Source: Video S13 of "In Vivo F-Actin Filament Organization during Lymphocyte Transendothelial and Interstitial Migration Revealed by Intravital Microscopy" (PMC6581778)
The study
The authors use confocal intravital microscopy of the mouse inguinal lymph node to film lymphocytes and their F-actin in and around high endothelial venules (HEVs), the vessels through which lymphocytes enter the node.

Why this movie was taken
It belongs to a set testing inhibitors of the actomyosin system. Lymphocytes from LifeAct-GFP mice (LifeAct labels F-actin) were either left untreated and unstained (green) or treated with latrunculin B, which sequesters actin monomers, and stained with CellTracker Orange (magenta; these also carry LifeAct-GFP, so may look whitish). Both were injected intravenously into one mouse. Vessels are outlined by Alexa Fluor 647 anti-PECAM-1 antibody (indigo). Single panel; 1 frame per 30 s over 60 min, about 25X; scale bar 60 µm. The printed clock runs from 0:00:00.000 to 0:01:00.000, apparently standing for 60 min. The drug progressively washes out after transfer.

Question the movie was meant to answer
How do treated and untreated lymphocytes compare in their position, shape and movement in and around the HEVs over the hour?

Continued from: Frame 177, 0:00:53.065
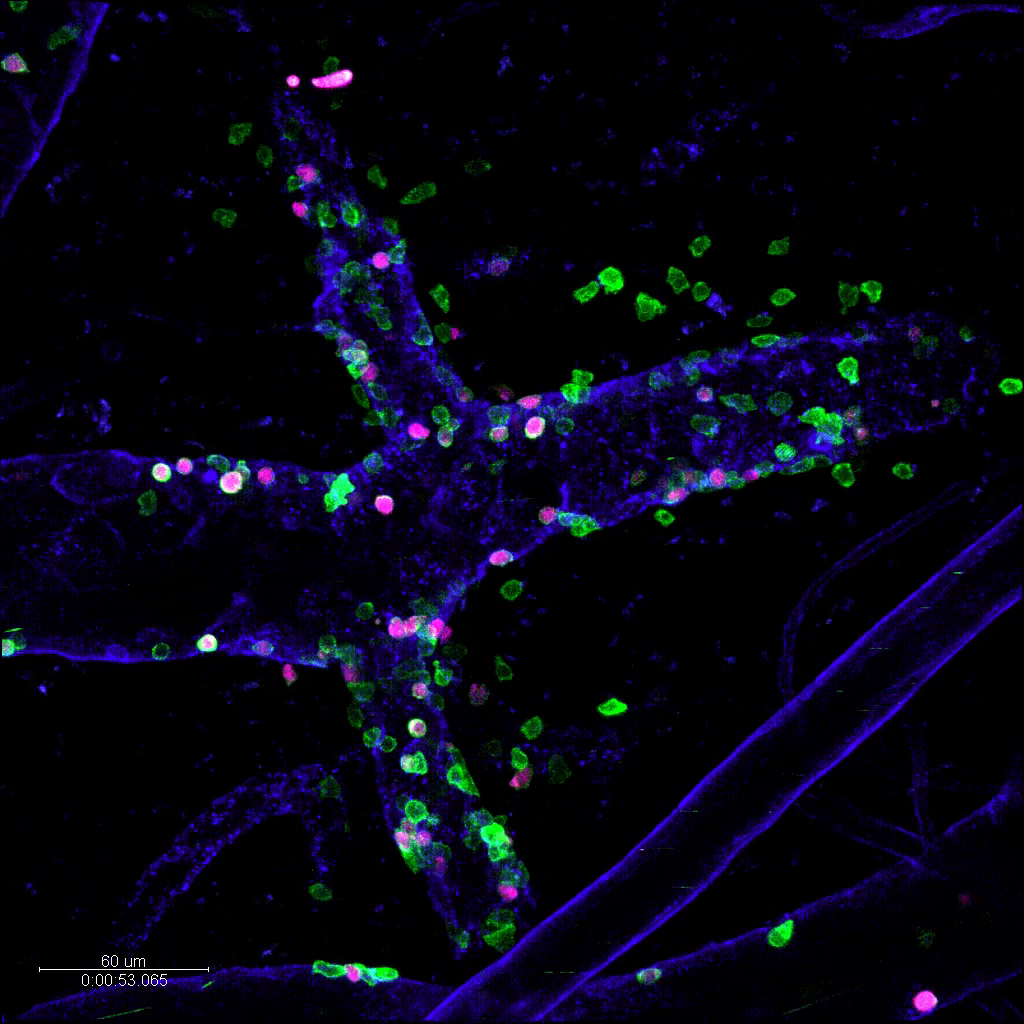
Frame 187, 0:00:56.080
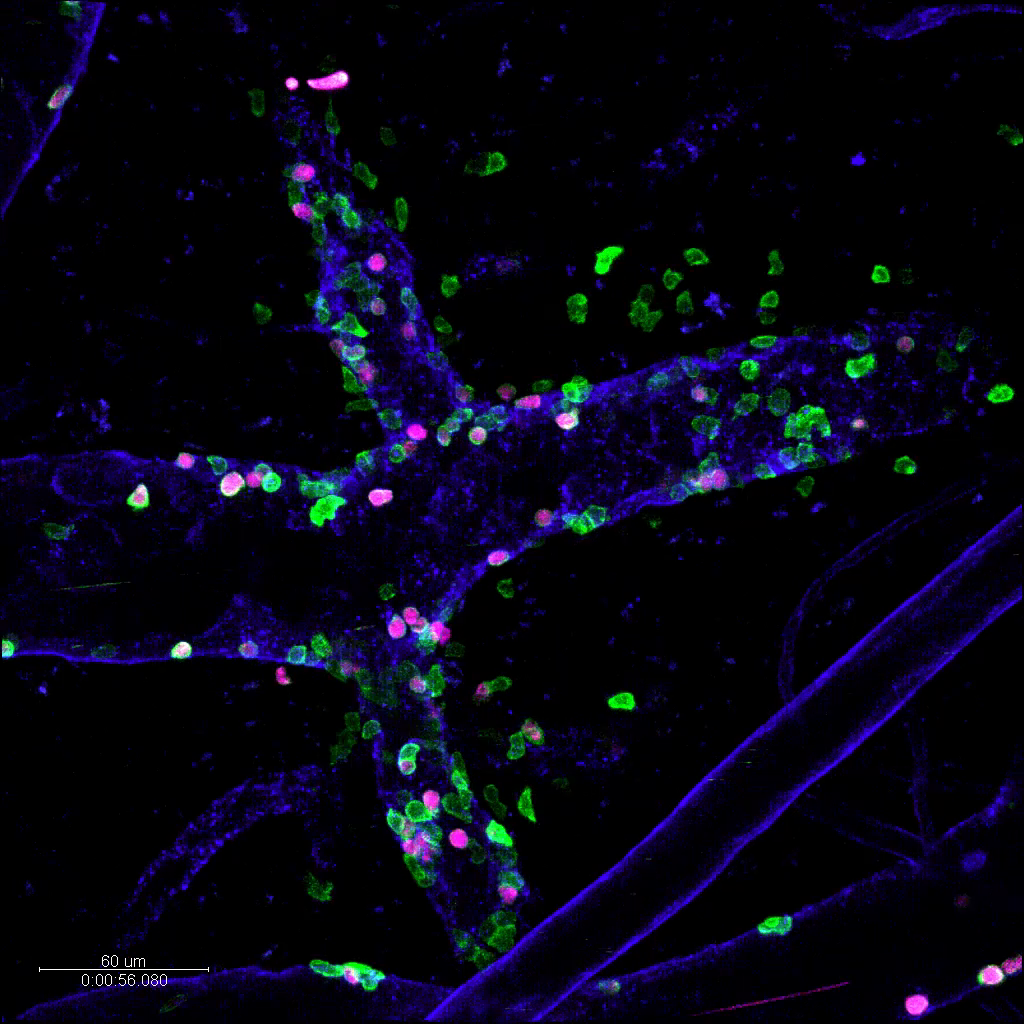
A few treated lymphocytes now move almost as fast as untreated ones, the strongest sign yet of partial recovery. The treated cell that left the lower branch, slow for several minutes, travels steadily about 16 µm in 3 minutes through the tissue, roughly parallel to the vessel and alongside untreated cells. At some 5 µm/min, and apparently outside the lumen, it probably has enough actin assembly to drive protrusion. On the endothelium, the treated cell that recently lodged at the upper junction moves about 11–12 µm into the right-hand branch, against the inferred flow, which drag would not explain.

Recovery is still patchy. The lower-junction group barely shifts, and a treated cell on the trunk's lower wall slides about 9 µm downstream. Another on the upper wall becomes angular while moving 12 µm downstream and off the wall line, so drag and crawling may combine. The treated cell suspected of crossing the upper-left wall is no longer visible there, leaving its exit unconfirmed.

The ragged untreated cell at the trunk's corner shifts another 8 µm, still reshaping its F-actin.

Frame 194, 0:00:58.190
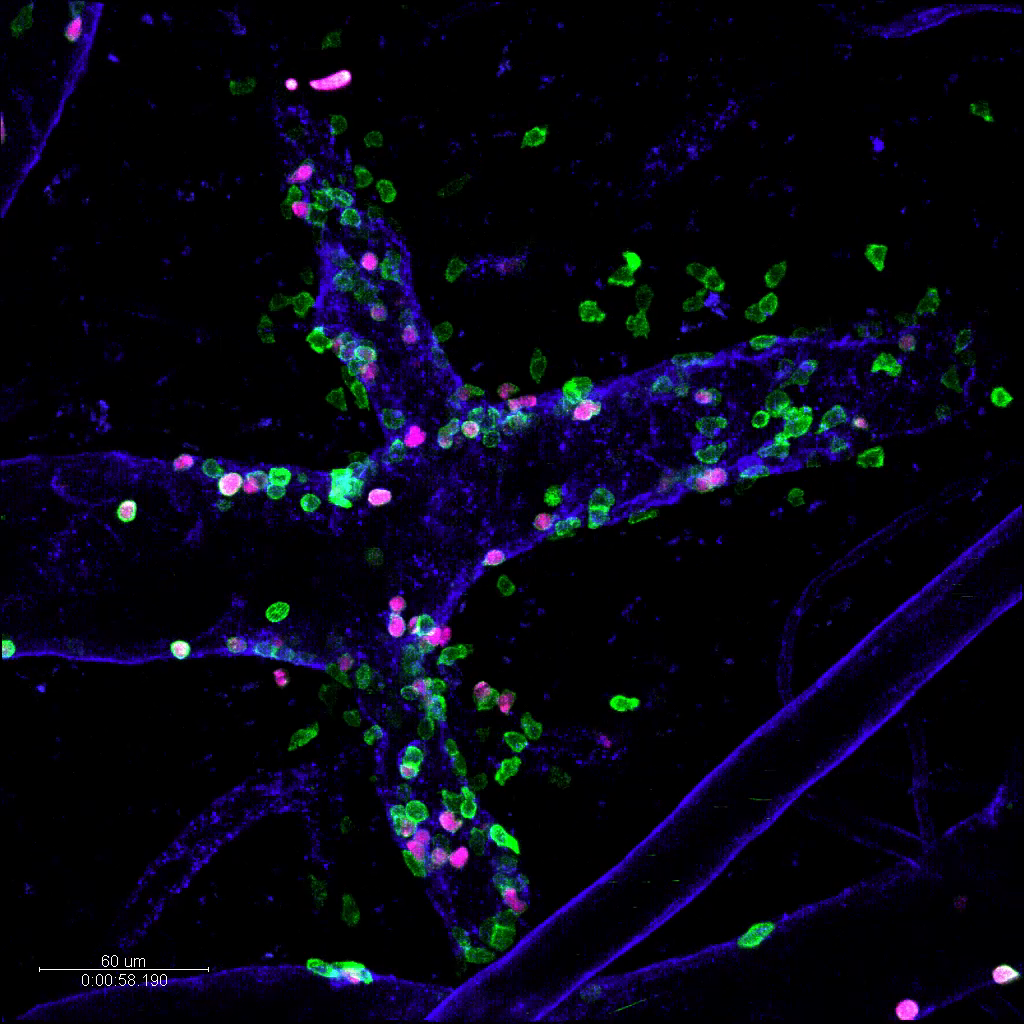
Regained motility now looks sustained in a few treated lymphocytes. The treated cell in the tissue beside the lower branch goes steadily another 14 µm or so in about 2 minutes, now toward the junction region, at a pace similar to its untreated neighbours. On the right-hand branch's upper wall, a treated cell advances about 7–8 µm farther into the branch, against the inferred flow. Both fit restored F-actin assembly as the drug presumably washes out.

Most other treated cells still hold. The angular one off the trunk's upper wall rounds up and drifts another 6 µm downstream, suggesting that its shape change did not establish effective crawling.

The ragged untreated cell at the trunk's corner draws in its protrusions and compacts against the PECAM-1-marked wall, about 11 µm back; crossing is possible but unseen. Another untreated cell moves about 17 µm outward from the lower branch, elongating. Bright, round untreated cells lodge briefly on the trunk's lower wall, so capture still often fails.

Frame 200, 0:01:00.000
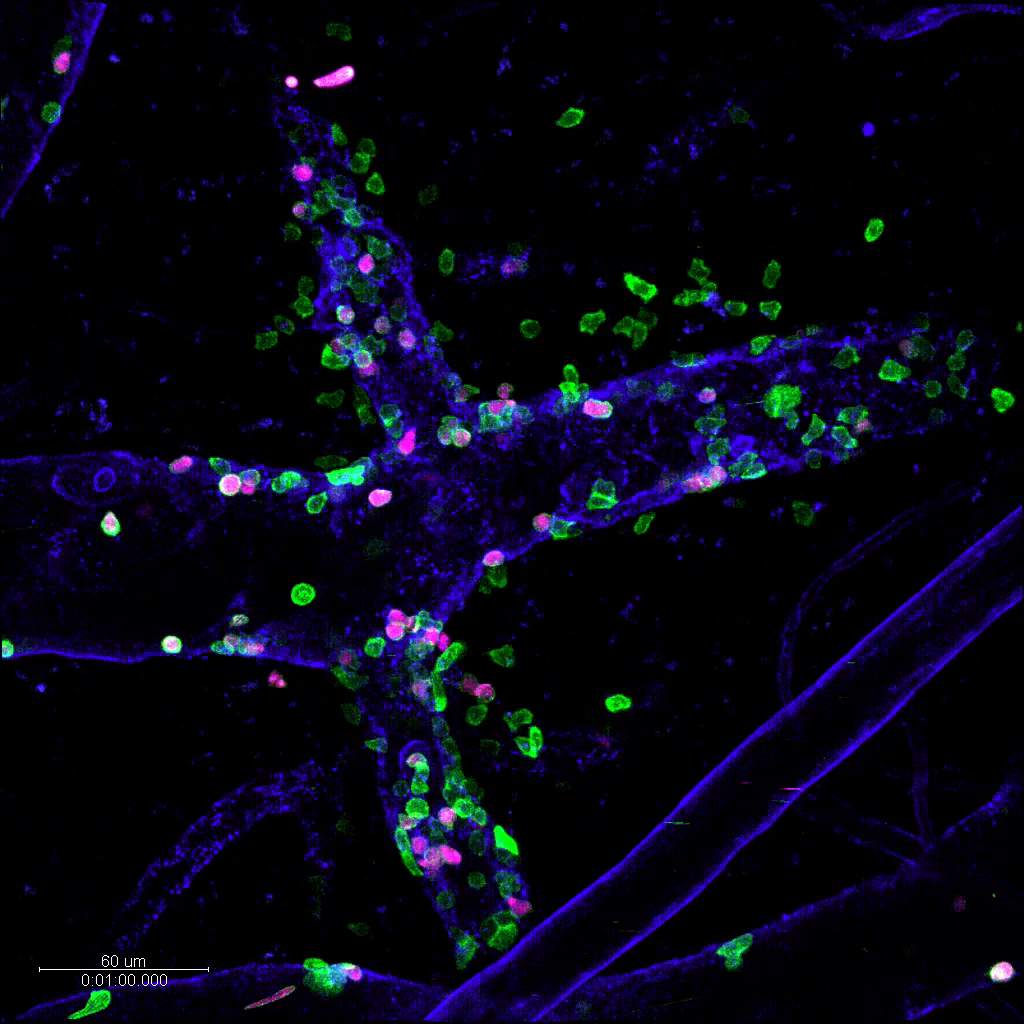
Motility remains confined to a minority of treated lymphocytes as the hour ends, while most still only adhere. In the tissue beside the lower branch, two treated cells advance together about 5–8 µm toward its wall. Another on the right-hand branch's upper wall makes a further 4–5 µm into the branch, in two similar steps, against the inferred flow. Both fit working F-actin assembly in these cells. Most treated cells at the lower junction and on the trunk's upper wall barely shift, and one in the trunk slips about 8 µm downstream.

Untreated cells still reshape and travel. The compacted cell at the trunk's corner spreads flat along the PECAM-1-marked wall, its crossing still unseen. One flattened outside the right-hand branch's lower wall rounds away from it, and an interstitial cell covers about 15 µm.

In the large lower vessel, a row of small untreated profiles appears briefly along the wall, probably one cell rolling during the z-scan. Overall, treated cells that have arrested hold on better than they crawl or exit. The film cannot show how many treated cells failed to arrest at all.

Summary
Lymphocytes enter a lymph node by arresting on HEV endothelium, crawling, crossing the wall and migrating into tissue. Arrest depends on chemokine-activated integrins, but actin helps here too: in neutrophils, latrunculin B weakens adhesion to ICAM-1 (PMC13685610). The later steps need F-actin turnover and contraction. Here both populations were already captured at 0 min, and the smooth neighbouring vessel held almost none.

Untreated cells changed shape, left the walls (clearly by 21–38 min) and crossed tissue, the fastest at roughly 5–10 µm/min. Detected untreated cells in the tissue around the HEV rose from about 12 to 41. Most treated cells stayed round at the wall, holding, detaching or slipping. In the trunk, 15 of 19 tracked treated cells drifted downstream and one upstream; drift in the side branches was mixed. A few treated cells did migrate. Two appeared to leave the lower branch, at 39–41 and 47–48 min, and the second later covered about 30 µm at 53–58 min. Others crawled against the inferred flow from about 41 min. This fits partial recovery as the drug, probably latrunculin B, washed out, but it was not general: the typical treated step stayed the same all hour, and the clearest upstream crawlers were recent arrivals, so less-affected cells are an alternative.

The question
Largely answered for movement and position. Treated cells typically moved 0.7–0.8 µm between images, against about 2.2 µm for untreated ones. Treated cells detected well clear of the HEV rose only from about 0 to 3, while those over it rose from about 38 to 47. In two other movies of the paper, dye-labelled cells under other conditions moved about 0.7–0.9 times as far as untreated cells, so the dye alone probably does not explain the deficit. The movie suggests that arrested treated cells hold better than they crawl or exit.

It cannot show how much arrest itself was reduced; the study reports fewer adherent cells after latrunculin B. Flattened depth hides exits, and counts are approximate. The film contains only 61 distinct images: one per minute if it spans an hour, but half an hour and doubled speeds if they were taken every 30 s.

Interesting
1. Slow downstream slip. Treated trunk cells, and some round untreated ones, slid 5–16 µm over several minutes, while neighbours held. Integrin bonds may break and reform under shear when crawling is weak. I am moderately confident; tracking alongside measured blood velocity, with and without LFA-1 blockade, would test it.

2. Lingering near the HEV. Many untreated cells gathered beside the walls, especially above the right-hand branch, and some turned back toward vessels. In other work, lymphocytes crawl in a perivascular channel between endothelium and stromal sheath before leaving it (PMC9715433). Whether that happens here is a guess; stromal labelling and longer tracking would help.

3. PECAM-1 rings. In the lower branch, a ring or arc is faintly visible by about 10 min and clearest at 54–60 min, around a treated and an untreated cell. It could be an HEV pocket, where lymphocytes are known to wait (PMC8487881), or an ordinary cell border. A cell-sized ring in the trunk appears only in the last image and may be a host leukocyte, since leukocytes also carry PECAM-1 (PMC3378580). Confidence is low; high-resolution z-stacks with VE-cadherin and leukocyte labels would decide.

